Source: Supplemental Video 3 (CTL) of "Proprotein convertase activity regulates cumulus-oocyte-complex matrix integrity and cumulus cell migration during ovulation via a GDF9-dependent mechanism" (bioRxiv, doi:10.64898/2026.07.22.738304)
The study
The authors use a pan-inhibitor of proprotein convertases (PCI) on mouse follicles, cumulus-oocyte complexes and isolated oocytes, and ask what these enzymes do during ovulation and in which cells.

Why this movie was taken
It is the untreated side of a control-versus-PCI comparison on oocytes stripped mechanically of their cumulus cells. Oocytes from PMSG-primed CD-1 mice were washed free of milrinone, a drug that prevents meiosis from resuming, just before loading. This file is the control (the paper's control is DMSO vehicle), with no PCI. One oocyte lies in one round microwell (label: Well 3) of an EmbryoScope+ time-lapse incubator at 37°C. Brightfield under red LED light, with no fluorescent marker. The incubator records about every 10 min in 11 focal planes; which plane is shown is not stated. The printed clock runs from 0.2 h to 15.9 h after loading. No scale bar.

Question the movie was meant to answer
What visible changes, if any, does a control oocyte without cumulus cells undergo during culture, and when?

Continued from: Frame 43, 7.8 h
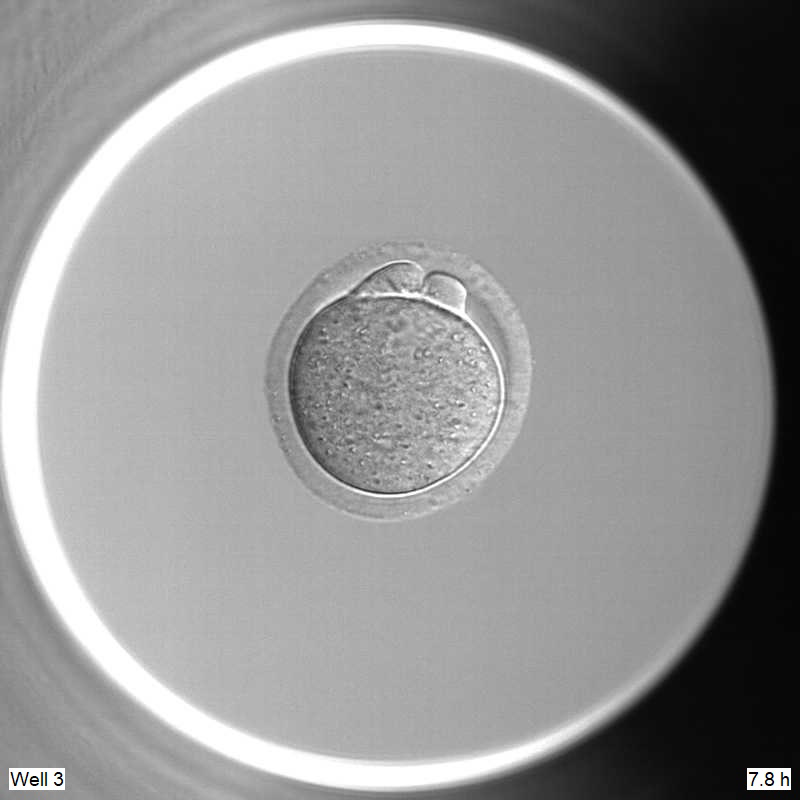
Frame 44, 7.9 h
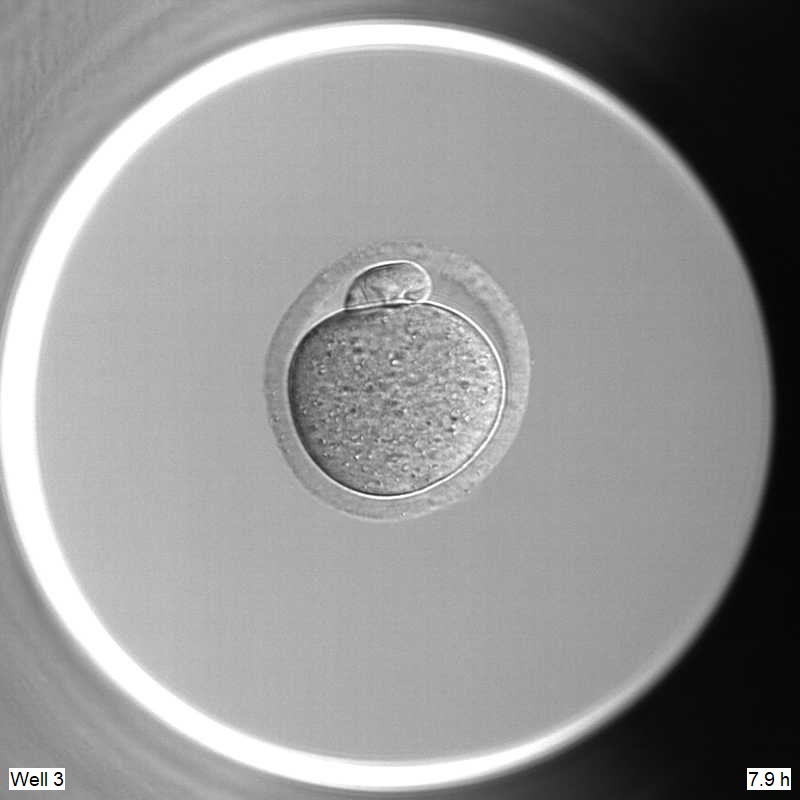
The oocyte is finishing its asymmetric division: within about 10 minutes, the two lobes of 7.8 h give way to one compact, oval first polar body with a sharper boundary against the oocyte. Where the second lobe stood, the oocyte surface is now smooth and convex, with clear perivitelline space above it. This favours a transient bleb or protrusion that was pulled back over a fragmenting polar body. The lobe could instead have merged with its neighbour or turned out of focus; lines inside the polar body may be membrane folds or an overlapping lobe.

In mouse oocytes completing meiosis II, two protrusions can form over the separating chromosome sets, and one is resorbed as the spindle rotates. Something similar, or simply cortical tension drawing a bleb back, may have happened here. The contractile ring has probably narrowed the neck, but abscission is not resolved, nor is a metaphase II spindle.

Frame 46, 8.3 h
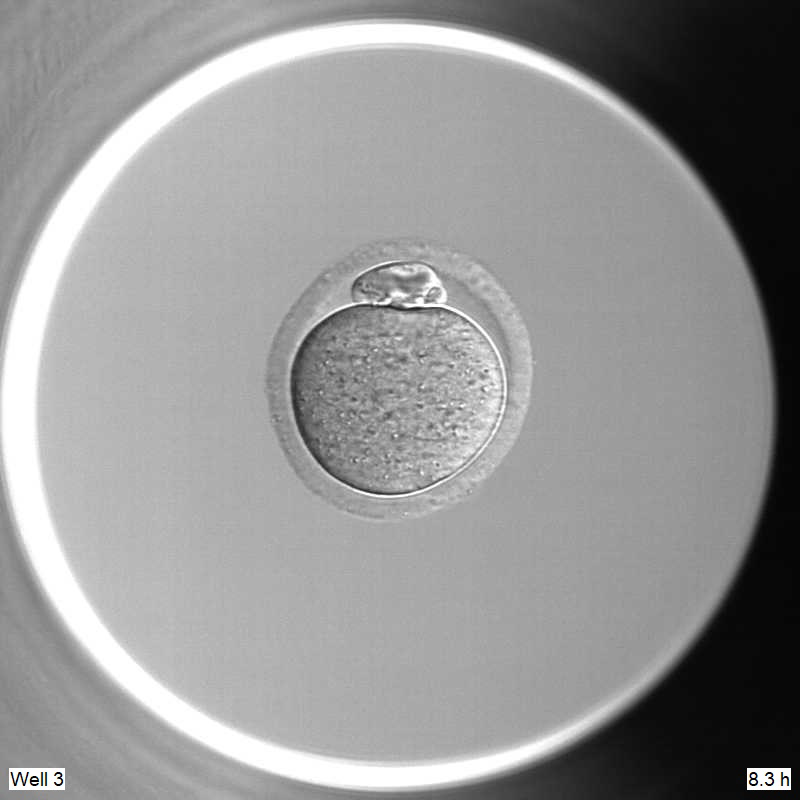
The oocyte has kept its first polar body, but the polar body has not settled. It goes from oval at 7.9 h to angular at 8.1 h, with one end drawn out along the oocyte, then becomes broader and lobed by 8.3 h, with a small rounded bulge or vesicle at that end. Such quick reshaping suggests that its cortex is still contracting and blebbing, although rotation or focus could alter its outline. My 7.9 h note made the polar body seem more settled than it was, and the earlier second lobe could have been part of this same reshaping.

The oocyte itself stays smooth and nearly round, flattening and denting slightly beneath the polar body. In other mouse oocytes, a midbody links the two cells before abscission, while CDK1 activity rises again and EMI2 restrains APC/C, setting up metaphase II arrest. This oocyte is probably in that transition, but neither the midbody nor the second spindle is visible.

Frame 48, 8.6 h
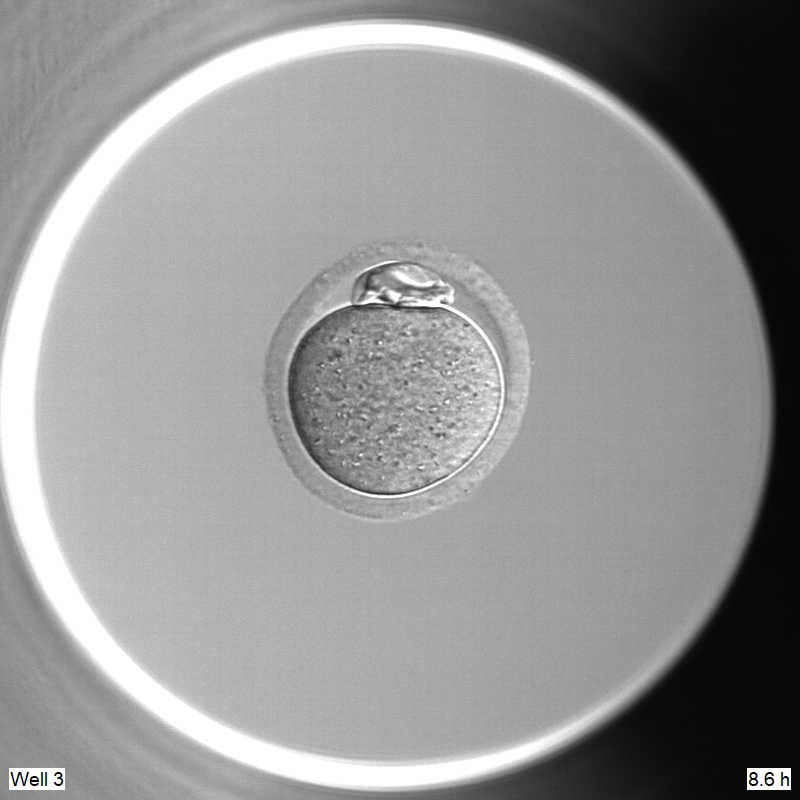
The first polar body is still reshaping about an hour after it appeared, while the oocyte beside it stays calm. Between 8.3 and 8.6 h the polar body changes from lobed to peaked and then to a lower, elongated, creased form. The rounded bulge at its drawn-out end is no longer distinct by 8.5 h, so it was more likely a transient bleb than a shed fragment, though it may have folded over or left focus.

The polar body's cortex is probably still contracting, with excess membrane folding as it is squeezed between oocyte and zona. Early degeneration, common in mouse first polar bodies, could also crease it, but it has not broken up.

The oocyte's slight dent beneath it has eased into a flatter contact, and its granules remain spread throughout. In other mouse oocytes, the chromosomes left behind now assemble a second spindle directly, without rebuilding a nucleus. No nucleus reappears here, which fits, but the spindle remains unseen.

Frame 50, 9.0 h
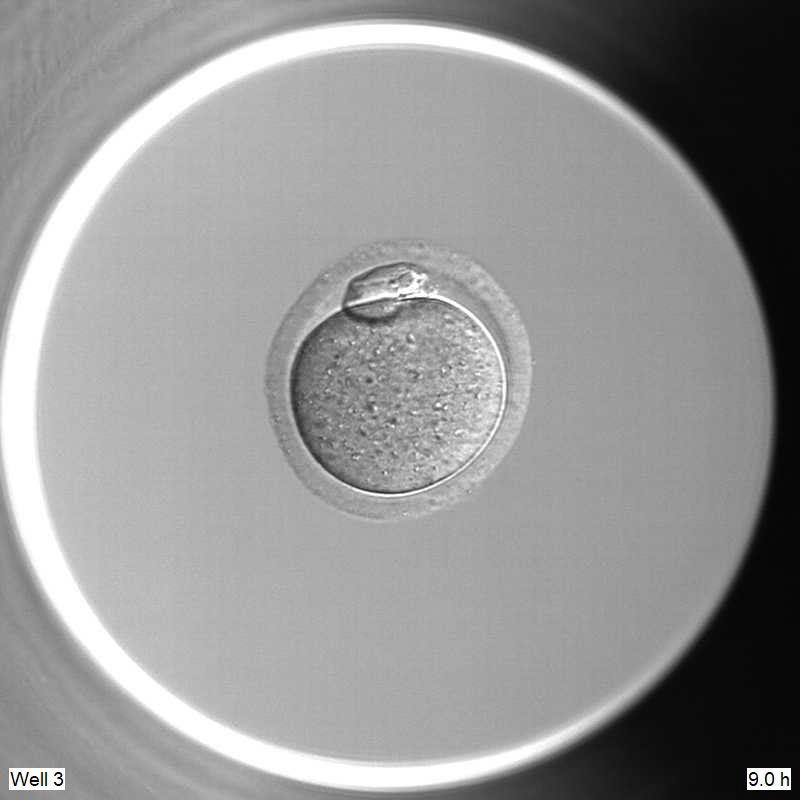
The oocyte and its first polar body are shifting against each other as the oocyte rounds up after division. The polar body narrows between 8.6 and 8.8 h while still sitting on a flattened surface. By 9.0 h it has tilted, and its lower edge lies across the oocyte as a crescent. The oocyte's own edge can be followed through that overlap, so the polar body is probably lying partly above or below the oocyte in depth, not denting it or being reabsorbed.

The flat contact is now convex, especially beside the polar body. Either the polar body slid, the oocyte rolled within its unchanged zona, or cortical tension rounded the oocyte and displaced its neighbour. Sliding would be easier once the two have separated, but a flexible midbody could also allow it, so abscission remains unproven.

Small vesicle-like irregularities crowd one end of the polar body, possibly blebs or early degeneration. The oocyte itself stays smooth and evenly granular, consistent with progress toward metaphase II.

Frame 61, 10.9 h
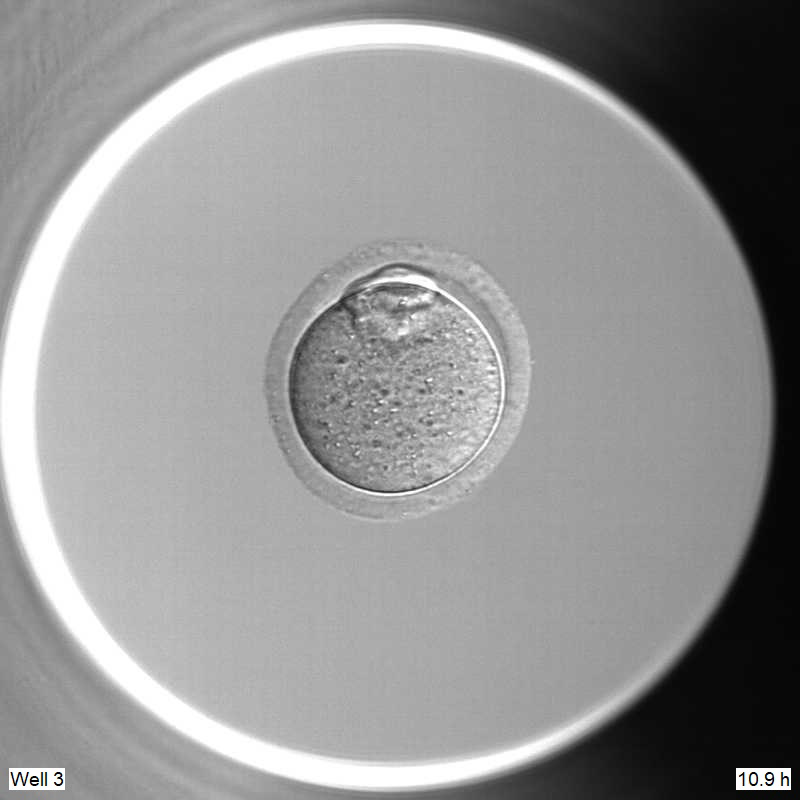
The oocyte is rounding up, and its first polar body, now soft and flattened, is being displaced over or under it. The crescent overlap of 9.0 h is nearly gone by 9.3 h, when the polar body lies stretched along the oocyte surface. Small vesicles still cluster at one end until about 9.5 h and have smoothed out by 9.7 h, which weakens my suggestion of early degeneration. Around 10.2–10.4 h a rounded lobe of the polar body slides across the rest of it, so its cortex is still mobile.

From 9.7 h a creased patch appears over the oocyte and grows through 10.9 h as the part in the perivitelline space thins. The oocyte's edge stays continuous through the patch, which favours overlap in depth over reabsorption, though brightfield cannot exclude partial fusion.

The oocyte becomes taller, filling space the polar body vacates. Cortical tension probably drives this and squeezes the polar body sideways.

In other mouse oocytes, the metaphase II spindle now sits beneath an actin-rich cortex, usually near the polar body. Here that region is obscured, but no nucleus has re-formed, which fits progression to arrest.

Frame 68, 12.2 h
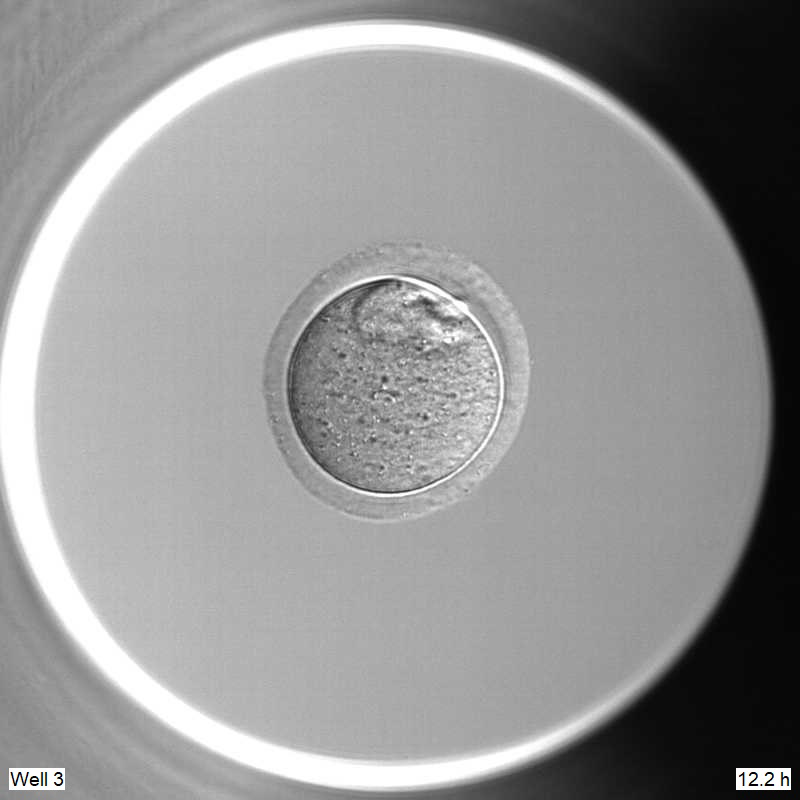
The oocyte is now almost round again, while its first polar body continues to slip over or under it. The part of the polar body in the perivitelline space slides gradually along the oocyte's edge, shrinking to a small rounded end by 11.7 h and a thin sliver by 12.2 h. The creased patch over the oocyte widens in the same direction. The zona's surface marks stay put, and the oocyte's own granules, which can be followed from one time point to the next, keep their orientation while the polar body travels some 20 degrees round the edge. The polar body is therefore sliding over the oocyte, not riding on a cell that turns inside its coat, at least in the plane of view. The oocyte's edge remains traceable past the patch, so overlap in depth still explains the disappearing profile better than reabsorption, though fusion is not excluded.

Rounding of the oocyte may press the soft polar body sideways against the zona. About 4.5 hours after extrusion, no second polar body or nucleus is visible. In other mouse oocytes, Mos–MAPK signalling and EMI2 hold metaphase II by restraining APC/C; this oocyte is probably arrested there, but its spindle remains unseen.

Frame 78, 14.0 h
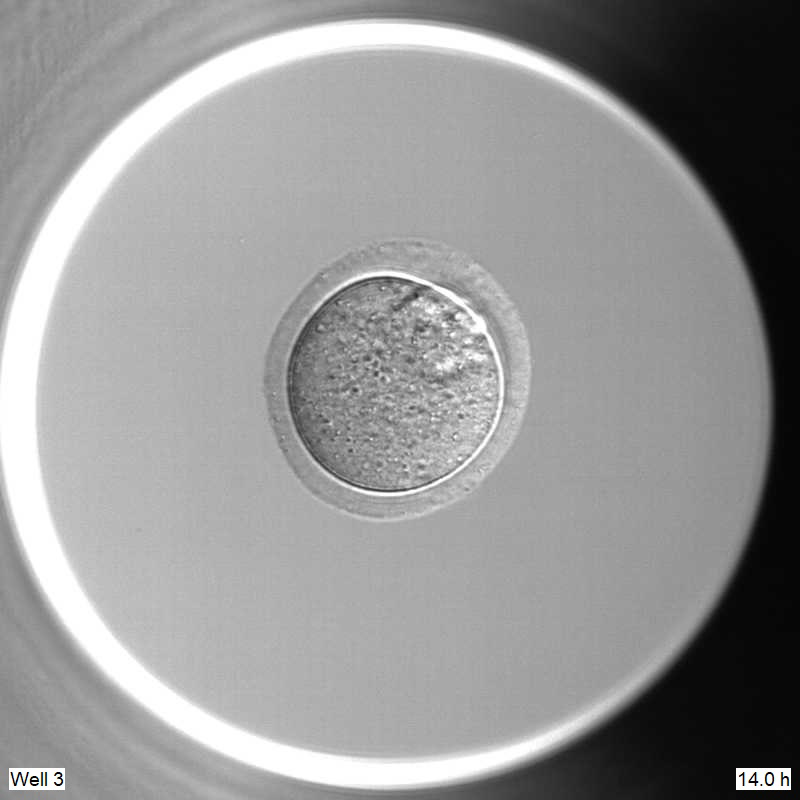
The oocyte keeps its round form and shows no further division, while its first polar body persists and creeps slowly around it. The creased patch stops widening; it shifts along the oocyte's edge in the same direction as before, and its trailing border clears the region it covered at 12.2 h. The patch's outline stays recognisable and becomes more compact by 13.6 h, which further weakens reabsorption, although it fades at 14.0 h, perhaps through flattening or focus. A sliver of polar body still shows at the rim. The granules inside the oocyte hardly turn over this time, so the polar body is still slipping through the narrow perivitelline space and is not carried by a rolling oocyte. Such free sliding suggests that the two cells are no longer firmly joined, though a long flexible midbody is not excluded.

More than six hours after extrusion, neither a second polar body nor a pronucleus is visible. In other mouse oocytes, premature activation would usually produce one or both, so their absence fits stable metaphase II arrest, though the spindle cannot be seen and the patch could hide small structures.

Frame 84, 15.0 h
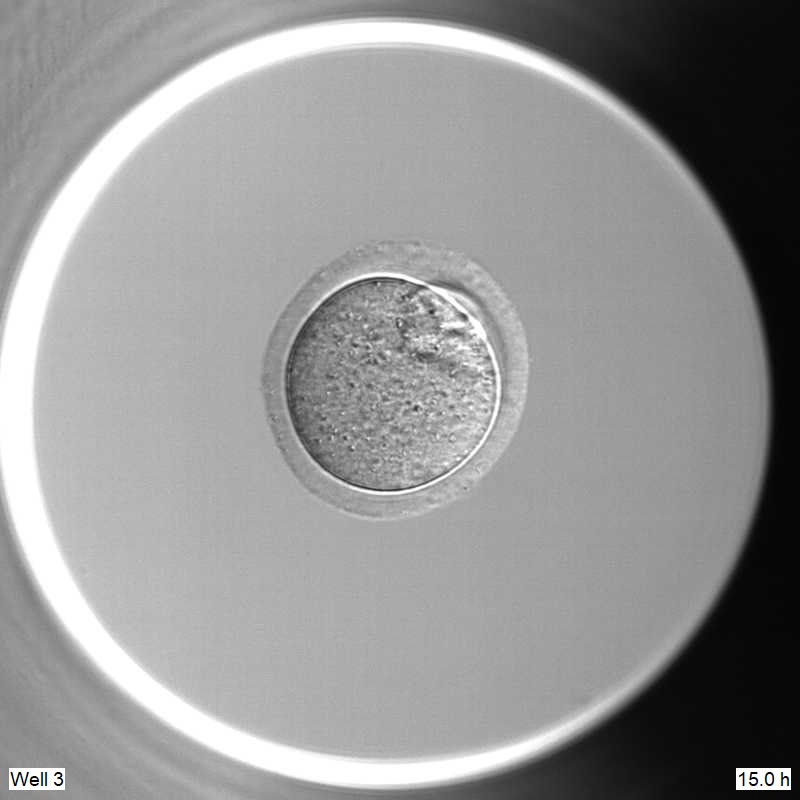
The first polar body is sliding back into profile at the oocyte's edge, while the oocyte stays undivided. The creased patch that faded at 14.0 h is distinct again from 14.1 h, so that fading was probably focus or a brief flattening. It lies almost wholly over the oocyte until about 14.7 h, then draws toward the nearest rim. There a thin crescent opens in the perivitelline space by 14.8 h and thickens by 15.0 h, as the oocyte surface beneath it flattens. Its reappearance beside the patch argues further against reabsorption, and fits a separate, soft cell slipping along the oocyte's cortex, because the oocyte's granules still show almost no turning.

A second polar body starting at this site would be the main alternative, but the crescent is thin and continuous with the patch, and no rounded bulge has formed. With no pronucleus visible about seven hours after extrusion, the oocyte is probably still held at metaphase II, although its spindle cannot be seen.

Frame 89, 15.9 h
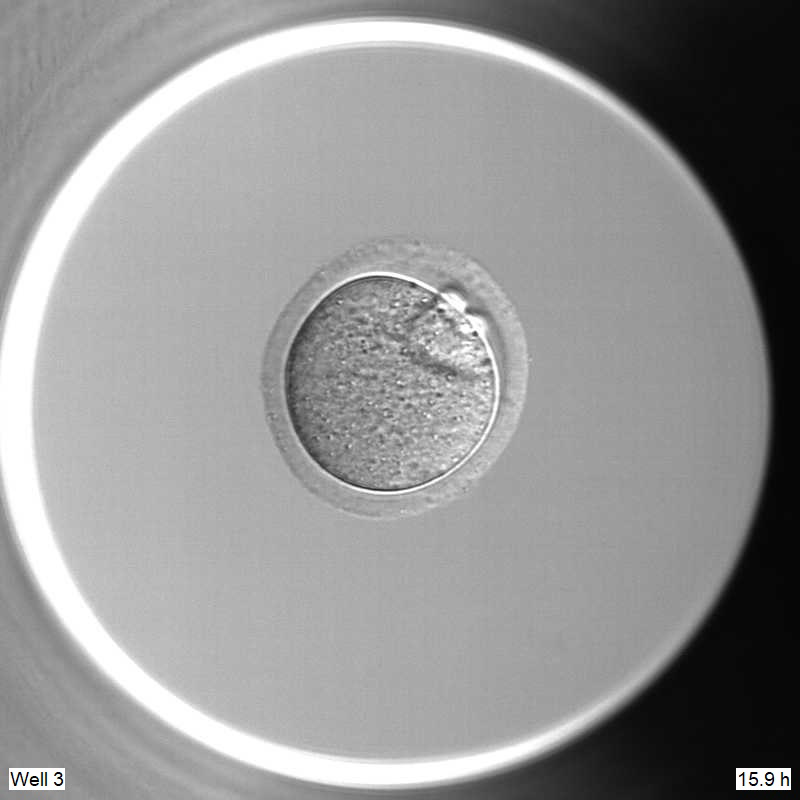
The first polar body is reshaping again, and may be starting to break up, while the oocyte stays whole and undivided. The thin crescent at the rim does not keep growing: by 15.2 h it has gathered into a shorter, uneven bulge, by 15.4 h that has drawn down against the oocyte and the flattened contact has largely rounded out, so my 15.0 h note read too much steady sliding into it. The rim bulges again from 15.5 h, and by 15.9 h two small rounded lobes stand beside the creased patch, which persists.

This swelling, drawing back and swelling again looks like blebbing, as near 8.3 h. The lobes may be blebs, vesicles or fragments: first polar bodies are short-lived cells destined for apoptosis (PMC3179692), but contraction alone could bleb this one. Second polar body extrusion seems less likely, given the lobes' small size and doubling.

With no visible pronucleus, metaphase II arrest remains likely but unproven. This control oocyte lost its germinal vesicle between 0.8 and 1.0 h and extruded a polar body between 7.6 and 7.8 h, all without cumulus cells.

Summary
A fully grown oocyte is held in prophase I by cAMP–PKA, which keeps CDK1 inactive; milrinone preserves that brake. With the drug washed out, this oocyte kept its nucleolus until 0.8 h and lost it by 1.0 h, so germinal vesicle breakdown occurred in that interval. The abruptness fits the switch-like CDK1 activation known from other mouse oocytes. It then kept a smooth outline for over six hours, probably assembling a spindle and attaching chromosomes. A granule-poor region that began where the nucleus had been moved outward, from near the centre at 3 h to about 60% of the way to one edge by 6 h, the likely trace of spindle migration. Between 7.6 and 7.8 h the oocyte extruded two cortical lobes there, which became one first polar body by 7.9 h, presumably after APC/C triggered anaphase. The polar body blebbed and creased until about 9.5 h, then flattened and slid around or over the oocyte, with small lobes beside it at 15.9 h. The oocyte rounded up and showed no second division or pronucleus, so metaphase II arrest is likely, but its spindle was never visible.

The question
For this oocyte, the movie clearly answers the question about visible maturation. Without cumulus cells, it underwent germinal vesicle breakdown between 0.8 and 1.0 h (nucleolus present at 0.8 h, absent from 1.0 h on) and first polar body extrusion between 7.6 and 7.8 h (smooth outline at 7.6 h, two lobes at 7.8 h), so meiosis I took about 6.6–7 hours. It then remained whole to 15.9 h, while its polar body reshaped and moved.

It only partly shows meiotic state: chromosome separation, abscission and metaphase II are inferred. One control oocyte says nothing about variation or fertilizability, and cannot show what PCI does or whether convertases are needed. That requires the PCI movie and many oocytes.

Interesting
1. The granule-poor region left the cell centre and moved toward the side where the polar body later emerged, mostly between about 4 and 6 h. This matches the 4–7 hours after germinal vesicle breakdown at which the spindle migrates in other mouse oocytes (PMC6168559), so brightfield may foretell the division site. The displacement is fairly certain, its identity as the spindle moderately so, because focus changes its outline. Test: image SiR-tubulin, labelled chromosomes and mitochondria in 3D, with and without formin-2 inhibition.

2. Two lobes at 7.8 h became one compact polar body by 7.9 h, followed by over an hour of blebbing. Two protrusions, one of which collapses, are known from meiosis II (PMC8448345), and the oocyte in the companion PCI movie also first showed two lobes at extrusion, so this may be a regular step in meiosis I rather than an accident. The change is clear, its cause uncertain. Test: image membrane, actin, myosin II and chromosomes every minute in z-stacks.

3. The polar body moved from the perivitelline space to a patch over the oocyte and crept some 50 degrees along its edge between 10.9 and 15.9 h, while the oocyte's own granules hardly turned. It therefore slid over the oocyte rather than riding on a rolling cell, at least in the plane of view. What pushes it is unknown; such movement would make the polar body a poor landmark for the spindle. Test: track cortical beads, the polar body and the spindle together.

